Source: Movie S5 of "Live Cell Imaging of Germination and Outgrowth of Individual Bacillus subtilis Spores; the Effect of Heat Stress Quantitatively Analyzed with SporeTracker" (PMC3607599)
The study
The authors built a closed, air-containing slide chamber and an image-analysis program to follow single spores of this aerobic bacterium over hours, and used them to test how a wet-heat stress affects spore behaviour.

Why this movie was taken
It is the heat-stress condition; a separate movie shows spores without the stress. Spores of the laboratory wild-type strain 1A700 (trpC2) were heat-activated (70°C, 30 min), heated in water at 85°C for 10 min, then placed between a thin agarose pad and a coverslip at 37°C. The pad holds defined minimal MOPS-buffered medium with the germinants asparagine, glucose, fructose and potassium chloride (AGFK). Single-panel phase-contrast view, 100X objective, no fluorescent marker. Dormant spores look bright; germinated spores and vegetative cells look dark. The methods give one frame per 30 s or 1 min for 4 to 5.5 h, and the matching figure covers 5 h; this file has 240 frames, with its exact interval not stated. No clock or scale bar is visible in the frames supplied.

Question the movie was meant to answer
After this heat treatment, what does each spore do over several hours on nutrient medium, when, and how much do individual spores differ?

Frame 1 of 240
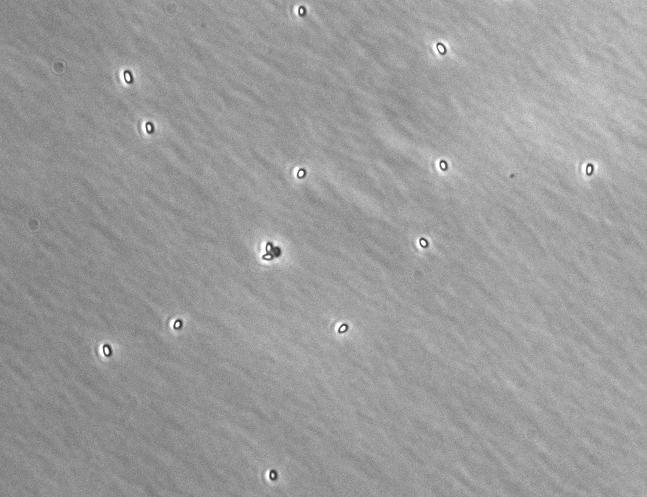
These are dormant *Bacillus subtilis* spores, each a dehydrated core packed with calcium-dipicolinic acid (Ca-DPA) and enclosed by an inner membrane, peptidoglycan cortex and protein coat. The dry core refracts light strongly, so phase brightness reports that it still holds its Ca-DPA and little water. From other work, AGFK acts through the GerB and GerK receptors in the inner membrane: ions and Ca-DPA leave, lytic enzymes degrade the cortex, and the core takes up water and turns dark. Metabolism then restarts, and the cell must repair itself, swell, shed its coat and grow into a dividing rod, using the oxygen in the chamber. Heating at 85°C may damage receptors, lytic enzymes or core proteins, so the movie can show which step is delayed or blocked in each spore.

At the start nearly all are dormant: twelve isolated spores and two in a small cluster have bright cores, so the heating has not made them release their Ca-DPA. The third member of the cluster is already dark; it probably germinated before filming or lost its core contents to the heat, and only later growth would show that it is alive. No outgrowth is visible. Brightness shows dormancy, not viability.

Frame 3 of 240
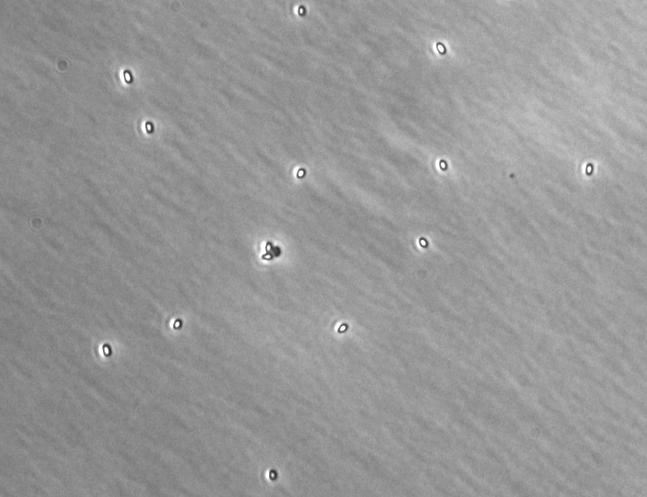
The spores stay dormant over these two frame steps. All twelve isolated spores and the two bright members of the cluster keep bright cores of unchanged size, so none has yet lost the bulk of its Ca-DPA or let water into the core. The interval is probably only a few minutes.

This lag doesn't yet point to heat damage. In other work, even unstressed spores wait minutes or longer after meeting AGFK before they release Ca-DPA rapidly, and the wait varies between spores, partly with receptor number. Receptor binding and early ion release may already be under way, because neither changes refractility enough to be seen here.

The dark member of the cluster has neither swollen nor elongated. That fits either a germinated spore still restarting metabolism or one killed by the heat, and so short an interval cannot separate them.

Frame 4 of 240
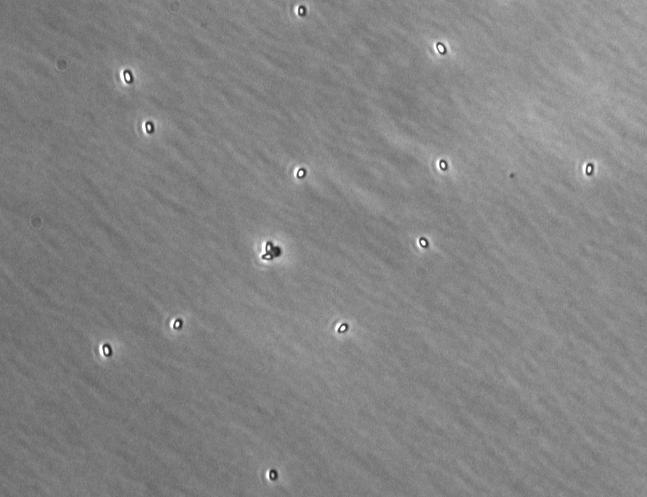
The spores remain dormant through this single frame step. All twelve isolated spores and the two bright members of the cluster keep refractile cores inside a sharp dark rim, so their Ca-DPA and low core water content are still largely in place. The slight dimming affects the whole field and is a lighting change, not core hydration.

No core looks intermediate between bright and dark. In other work, once a spore commits, rapid Ca-DPA release and the following core hydration take a few minutes, so a spore in that phase would probably show some dimming within a frame or two. These spores are therefore most likely still in the lag before rapid release, though one that had only just begun could be missed. It is too early to attribute the wait to the 85°C treatment.

The dark member of the cluster still shows no swelling or elongation, so its viability remains unknown.

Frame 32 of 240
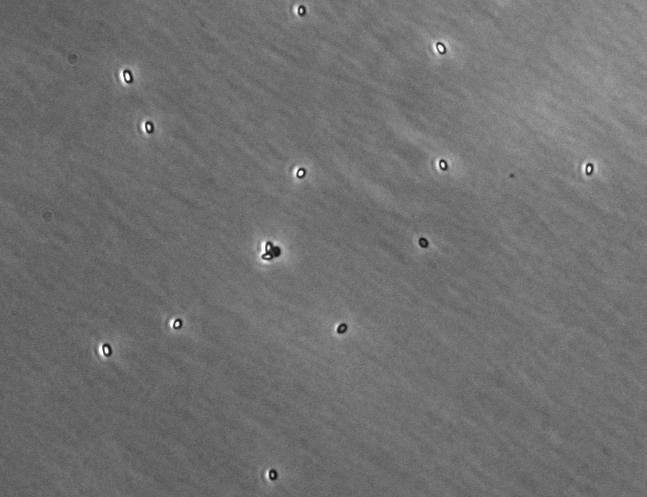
Two isolated spores are now germinating, the first commitments after a long lag, while the other ten and the two bright cluster members hold their Ca-DPA. Both stay refractile through about frame 27, then fade almost together. By frame 32 each core is an intermediate grey, the spore level with the cluster slightly darker than its neighbour below the cluster, so both are caught partway through core hydration.

Such a long wait followed by loss of most brightness within about five frames fits triggered germination better than slow leakage from a heat-damaged core. In other work, Ca-DPA leaves rapidly through SpoVA channels, then CwlJ and SleB degrade the cortex so the core can expand and take up water. In this study's movie of unheated spores, most followed cores go dark in two to four frames, so if the intervals match, release or hydration is slower here. Heat-weakened CwlJ is a possible reason: losing CwlJ lengthens Ca-DPA release several-fold in *Bacillus* spores (PMC3772816). Cortex breakdown cannot be seen directly.

Neither has elongated, so recovery of metabolism is untested. The cluster's dark member still shows no growth, which leaves damage or slow repair possible.

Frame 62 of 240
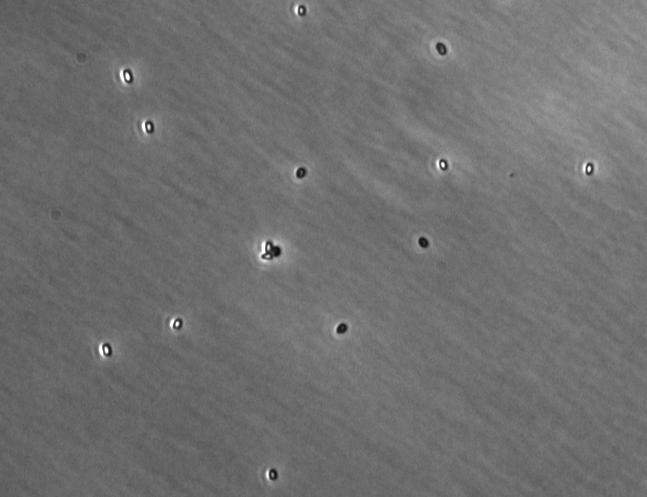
Two more isolated spores have germinated, so four of twelve have now lost their brightness, while eight and the cluster's two bright members still hold their Ca-DPA. The spores commit individually: the core farthest from the cluster fades between about frames 40 and 46, the one above the cluster begins to fade near frame 43, and none followed through frame 62.

The germinating cores differ in how fast and how far they darken. The first pair became dark over roughly eight frames, by about frame 37. The farthest core drops quickly to grey and then stays there, with a pale centre inside its dark rim. The one above the cluster reaches grey within about five frames, then darkens gradually over the next fifteen or so. The quick drop fits Ca-DPA release; the slower phase is probably cortex degradation with core swelling and water uptake. Heat-weakened CwlJ or SleB could slow this step or leave it incomplete, but natural variation, or a different focal height for the pale core, could too.

No germinated spore has elongated, including the first pair, some thirty frames after their drop. They may be repairing damage and restarting metabolism, which is slow in minimal medium, or be unable to grow. The cluster's dark member is unchanged even longer, making death or severe injury more plausible.

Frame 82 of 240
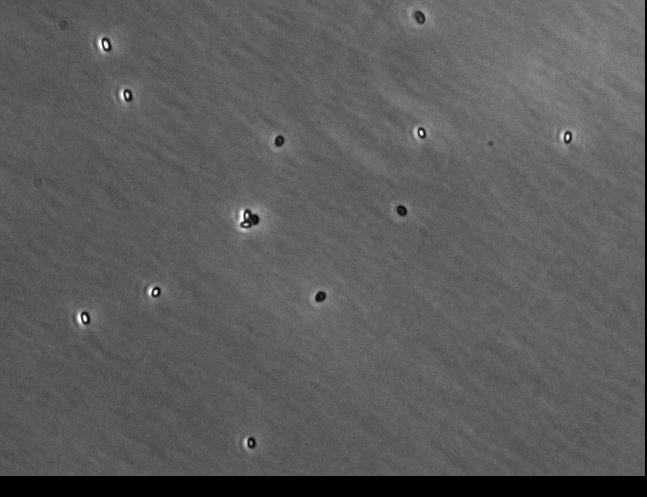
Germination has paused: no further spore released its Ca-DPA during these twenty frames, and none has since about frame 47. The seven isolated spores still in view that were refractile remain so, as do the cluster's two bright members. The eighth was still bright at frame 79, before the whole field shifted and carried it out of view, so its later fate is unknown. Steady brightness argues against slow, general leakage from heat-damaged cores. These spores are probably still below the threshold for commitment, through few or heat-impaired receptors or natural slow response; the frames cannot separate these.

The four germinated spores remain short ovals, with no burst coat or elongation, even the first pair some fifty frames after their drop. The one farthest from the cluster keeps the pale centre it has shown since its drop, so its core has not visibly hydrated further, unless focus hides the change; the one above the cluster has darkened a little more. Repair and restarting protein synthesis, or a block to both, remain possible. The cluster's dark member still shows no growth.

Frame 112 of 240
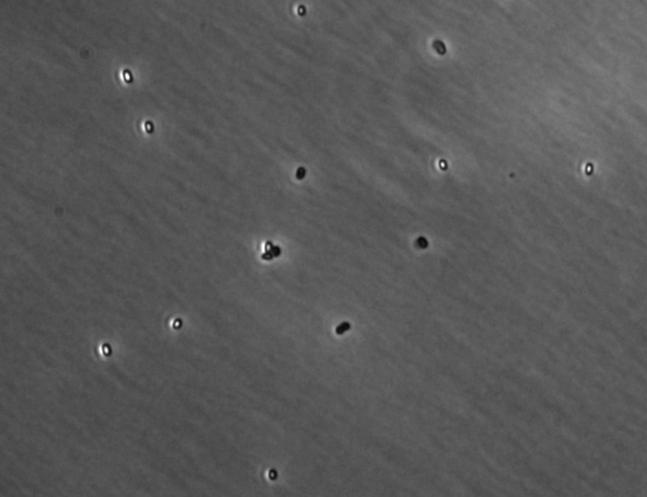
Outgrowth has begun: at least one germinated spore has rebuilt enough metabolism to grow after the heat treatment. The dark spore just below the cluster is slightly longer by frame 102 and a short, waisted rod by 112, probably a new cell emerging from its coat. This requires new protein and wall synthesis, which passive water uptake alone would not explain.

The other three germinated spores lag behind. The one farthest from the cluster has become a broader, paler oval, which fits swelling. The one nearest the cluster has lengthened only a little, and the third has an uneven outline at 112 that could be early emergence. Recovery time therefore varies even after germination.

In the cluster, the lower bright member turns dark between frames 107 and 112, ending the germination pause; its upper neighbour stays bright, and the original dark member still shows no growth. The isolated spore lost from view is back and still refractile, so eight of twelve remain dormant.

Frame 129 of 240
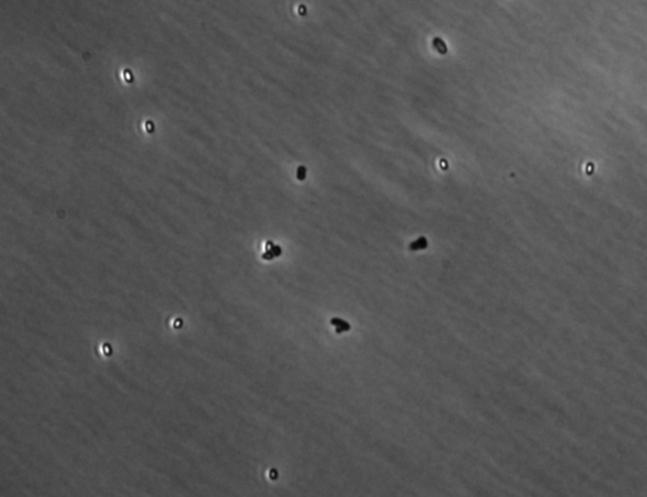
Outgrowth is now clear in a second germinated spore and likely in a third, so metabolism has recovered in most of the early germinators. The germinated spore level with the cluster extends a growing cell from one end. What was a faint bulge at frame 112 becomes a distinct, dark, waisted projection by 129, supporting early emergence in the last note. Its initial faintness may partly reflect growth out of the focal plane.

The leading outgrower, below the cluster, changes abruptly between frames 115 and 118 from a short rod to an angled shape, then one arm lengthens. So sudden a bend is too fast for growth alone; probably the cell swung out of a split coat still attached to it, though early division with folded daughters cannot be excluded.

The germinated spore above the cluster slowly becomes a squarer, slightly longer short rod. The one farthest from the cluster keeps its pale centre but has lengthened by about 15% since frame 112, so it is swelling slowly rather than stalled, with no distinct cell emerging yet. No new spore germinates: eight isolated spores and one cluster member remain refractile, and the cluster's dark members show no growth.

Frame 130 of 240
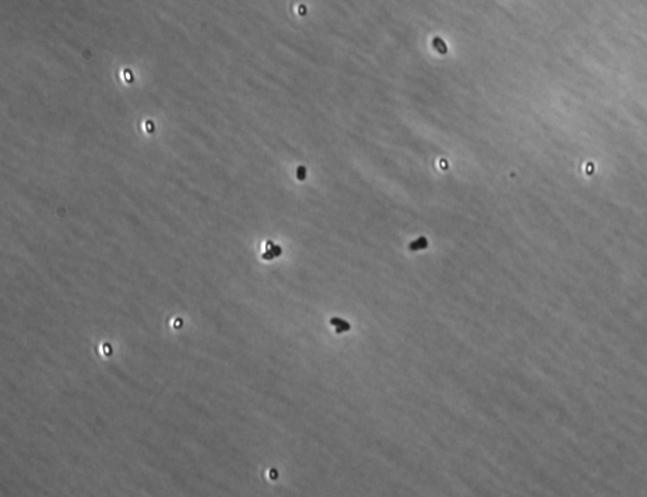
The spores and outgrowing cells did not visibly change over this single frame step. The eight isolated dormant spores and the cluster's upper member keep refractile cores inside sharp dark rims, so they still hold their Ca-DPA; the lighter background affects the whole field and is not a change in core hydration.

The two clear outgrowers keep the same outlines. That is expected even if both are growing: if the file spans about five hours, one frame is little more than a minute, and a cell in minimal medium would probably lengthen by only a percent or two. The leading outgrower also holds its angled shape, so its earlier abrupt bend was not the start of continuous movement. The parts are probably still held together by coat remnants or an unseparated division site, which this frame cannot distinguish. The slower germinated spores and the cluster's dark members give no new evidence of recovery or death.

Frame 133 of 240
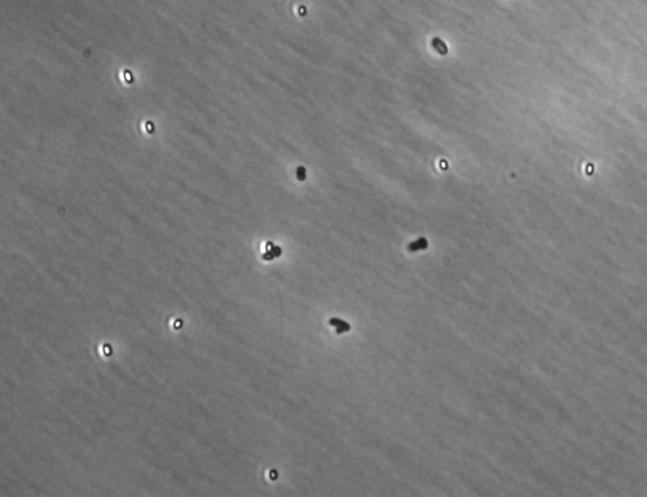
The spores and outgrowing cells did not visibly change state over these three frame steps. All eight isolated dormant spores and the cluster's upper member stay refractile, so none has started bulk Ca-DPA release. Because they share one pad with cells that are already growing, lack of germinant or oxygen is an unlikely reason for their wait; it probably lies within each spore, as few receptors, heat damage or both, though no unheated spores are shown here for comparison.

The two clear outgrowers stay dense and whole, with no sign of lysis. Any lengthening is at the limit of what can be measured, as expected for slow growth in minimal medium over so few frames. The germinated spore above the cluster has a faint waist that may be early emergence, but it is no stronger than the frame-to-frame variation. The pale-centred oval and the cluster's two dark members still show no outgrowth.

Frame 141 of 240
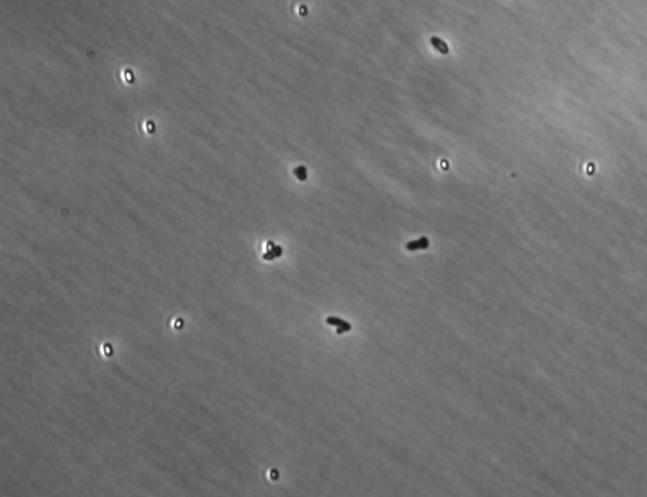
The last two early germinators are now beginning outgrowth. The one above the cluster changes steadily from a short rod at frame 133 to a wedge with a side bulge by 141. The bulge builds over successive frames, so it is more than flicker, and the faint waist noted earlier was probably early emergence. Renewed wall synthesis is probably pushing the cell through a split coat, though partial rotation of the cell could add to the shape. The pale-centred oval, farthest from the cluster, is now about a tenth longer than at 133, and one end has turned dense and dark while the rest stays pale, probably a new cell leaving its coat.

The two clear outgrowers keep elongating. In the leader, the long arm extends while the short stub beneath it does not, which favours an attached coat remnant over two folded daughters, since both daughters should grow. The cell level with the cluster lengthens at its narrow end; its wider end is probably still in the coat.

Eight isolated spores and one cluster member remain refractile, and the cluster's dark members still show no outgrowth.

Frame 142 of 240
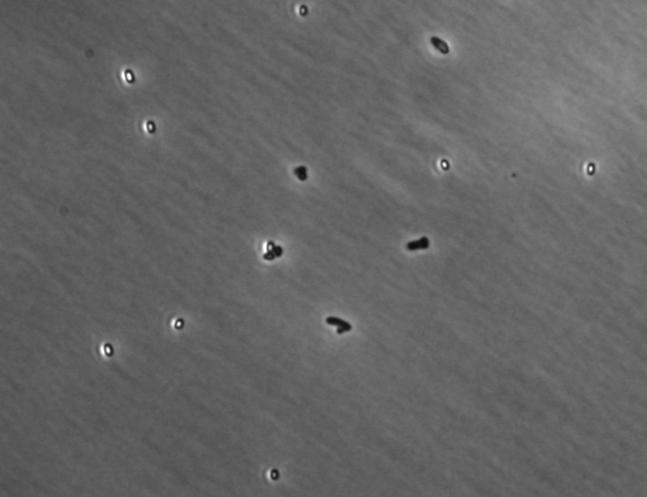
The spores and growing cells did not visibly change state over this single frame step. The eight isolated dormant spores and the cluster's upper member stay refractile, with no grey intermediate, so none shows bulk Ca-DPA release or core hydration. Even beside four outgrowing cells on the same pad, they remain uncommitted.

The outgrower above the cluster keeps its wedge and side bulge. This fits an emerging cell held in place by its split coat better than one freely tumbling, though one frame is a weak test. The two leaders stay dense and intact, and any lengthening is too small to measure, as expected for slow growth in minimal medium. The farthest outgrower keeps its one dark end on a still pale body, so that contrast is not a flicker, which supports an emerging cell. The cluster's two dark members still show no outgrowth, leaving slow repair or death open, especially for the one that darkened only recently.

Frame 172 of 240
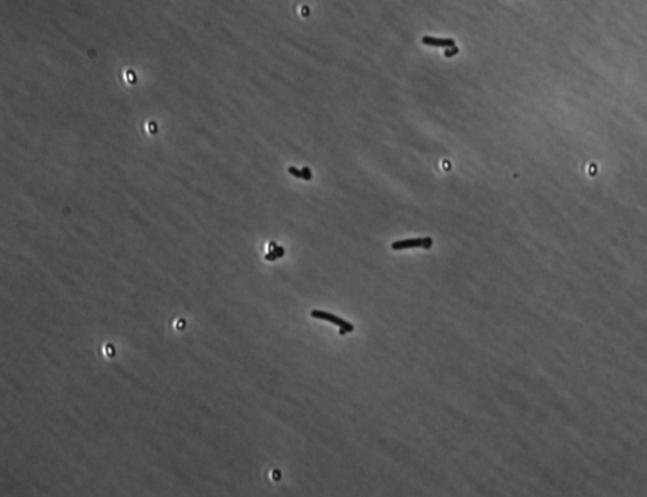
All four isolated spores that germinated early are now growing cells, so the slower two were delayed rather than blocked by heat injury. The cell farthest from the cluster extends its dark end into a rod by frame 150, swings abruptly away from a small hooked remnant between 152 and 155, then elongates past the late outgrower above the cluster. Its earlier pallor and swelling probably preceded renewed synthesis; the remnant is probably its split coat.

The two leaders lengthen steadily, by roughly 1.8- to 1.9-fold over thirty frames, so their metabolism and wall synthesis now sustain growth with a length doubling in about 33 to 37 frames. The cell level with the cluster advances from its free end while its wider, probably coat-capped end stays in place. The leader's stub does not grow, further favouring a coat remnant over a daughter. The cell above the cluster pushes its side bulge into a short arm. No division is clear.

Eight isolated spores and one cluster member remain refractile; the cluster's two dark members still show no outgrowth.

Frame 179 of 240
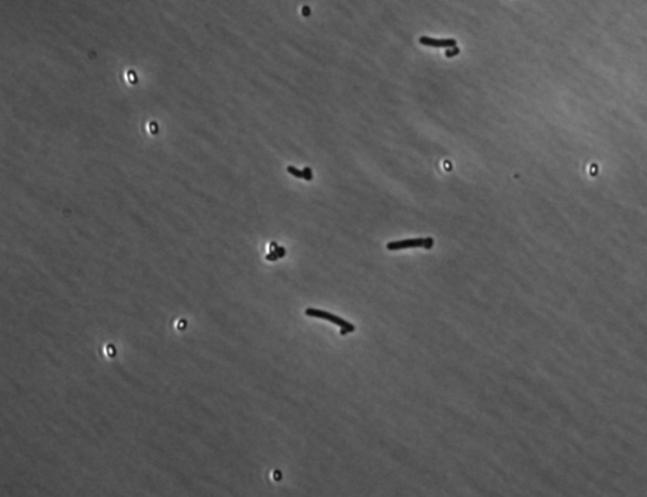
Another isolated spore has germinated, the first new commitment since the cluster's lower member darkened around frame 110. The dormant spore farthest above the cluster keeps its bright core through frame 174, loses it at about frame 175 and is phase-dark by 179. So abrupt a drop after so long a wait fits triggered Ca-DPA release and core hydration, and argues against slow heat-induced leakage. This spore's receptors and SpoVA channels therefore probably survived the heat, and its delay lay mainly before commitment. Whether it can grow is untested.

The two leaders lengthen by roughly 15% in seven frames and the rod farthest from the cluster by somewhat less, consistent with the earlier growth rate, so wall synthesis is being sustained. The late outgrower above the cluster lengthens by about a tenth, so its short arm is growing at a similar relative rate. The leader's stub and the wide, probably coat-capped end of its neighbour still do not grow, and no division is clear.

Seven isolated spores and one cluster member stay refractile, while the cluster's two dark members show no outgrowth.

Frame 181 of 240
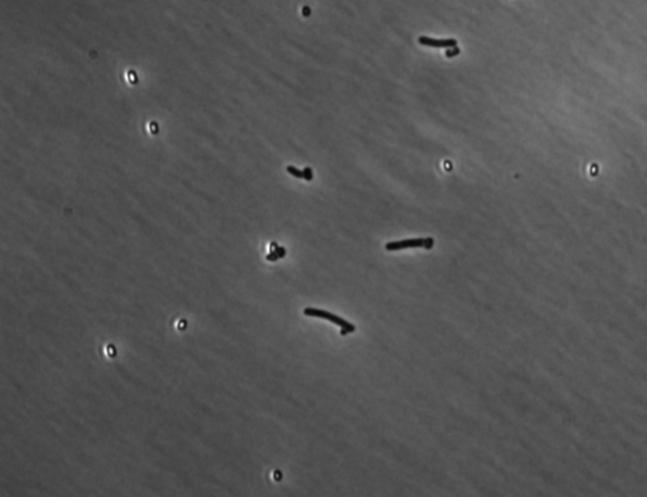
The spores did not change state over these two frame steps, and the established outgrowers only continued to elongate slowly. In the three longer cells the free end advances by a few percent of cell length at most, close to the limit of measurement but in line with the earlier rate, while the end at the probable coat remnant stays put. This need not mean growth at the tip: in other work, *B. subtilis* rods insert new wall along their sides, so a cell held at one end by its coat would push only the other end outward. No division is clear, and the short arm of the cell above the cluster has not measurably lengthened.

The most recently germinated spore remains a compact dark oval, as expected so soon after core hydration, since the earlier germinators took tens of frames to grow out. Seven isolated spores and one cluster member stay refractile, and the cluster's two dark members still show no outgrowth.

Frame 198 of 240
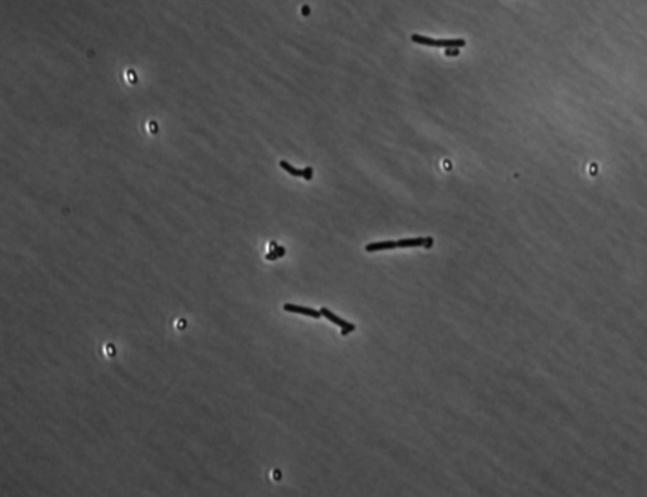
The leading outgrower has now divided, so at least one heat-treated spore has completed the path from dormancy to daughter cells. A faint waist near mid-cell around frame 189 deepens into a gap, and by 198 two nearly equal daughters meet at an angle, their new poles offset. In other work, FtsZ guides a septum across mid-cell and autolysins then split the shared wall, so the septum probably formed before the waist was visible. One daughter keeps the non-growing coat remnant.

The cell level with the cluster gains a similar mid-length notch by 195 to 198, but its halves are still in line. Both cells lengthened about 1.4-fold, the same rate as before, so starting to divide has not slowed elongation.

The rod farthest from the cluster slides along its hooked remnant, which swings to lie parallel to it by about frame 192, and by 198 the rod extends past it. It has probably pulled free of its coat; both ends now advance. The late outgrower's arm lengthens clearly.

The latest germinated spore remains a compact oval, seven isolated spores and one cluster member stay refractile, and the cluster's dark members still show no growth.

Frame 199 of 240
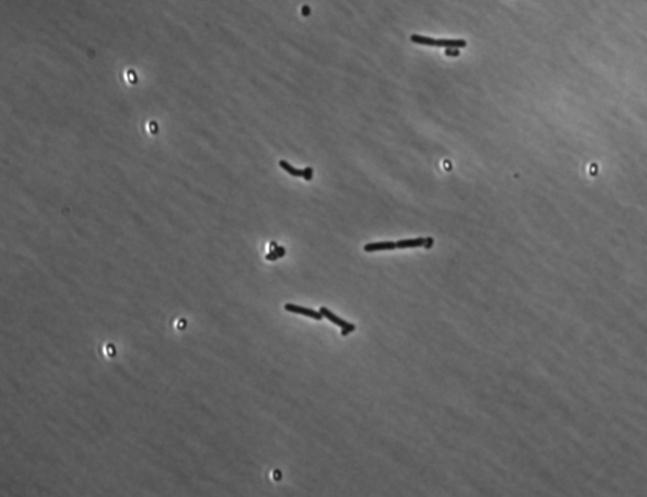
The spores and growing cells did not visibly change state over this single frame step. The leader's two daughters still meet at an angle with offset poles. The far daughter may have slid very slightly along its sister, as separated cells pushing against each other could do, but the shift is close to frame-to-frame variation.

The cell level with the cluster keeps its mid-length notch with its halves in line, so a septum has probably formed but the shared wall is not yet fully split. Its free end advances barely measurably. The rod farthest from the cluster has a slight kink near mid-length in both frames, which could be an early division site or only a bend. Its shed remnant lies beside it, separate and not growing, supporting release from the coat.

Seven isolated spores, including the two on the far side of the growing cells, and one cluster member stay refractile; the slight brightening is field-wide. The latest germinated spore and the cluster's dark members still show no outgrowth.

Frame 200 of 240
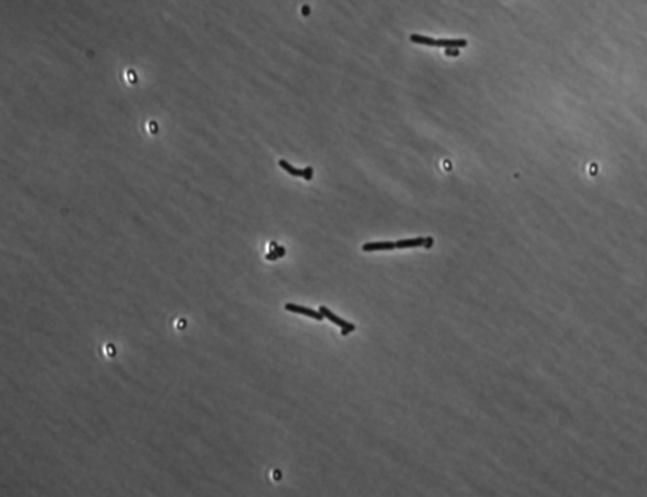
The spores and growing cells did not visibly change state over this single frame step. The cell level with the cluster nudges its free end outward by a few percent of its length at most while its coat-capped end stays put, and the rod farthest from the cluster may extend slightly at both ends. Both shifts are near the measurement limit but fit the earlier rate. That rate, about 1.4-fold between frames 181 and 198, implies a doubling in roughly 35 frames, or about 45 minutes if the file spans five hours. This is plausible for healthy *B. subtilis* in minimal glucose medium, so heat injury probably delayed these cells more than it slows them now.

The notch in the cell level with the cluster has not visibly opened further, and the leader's daughters keep their offset. Seven isolated spores and one cluster member stay refractile; the latest germinated spore and the cluster's dark members still show no outgrowth.

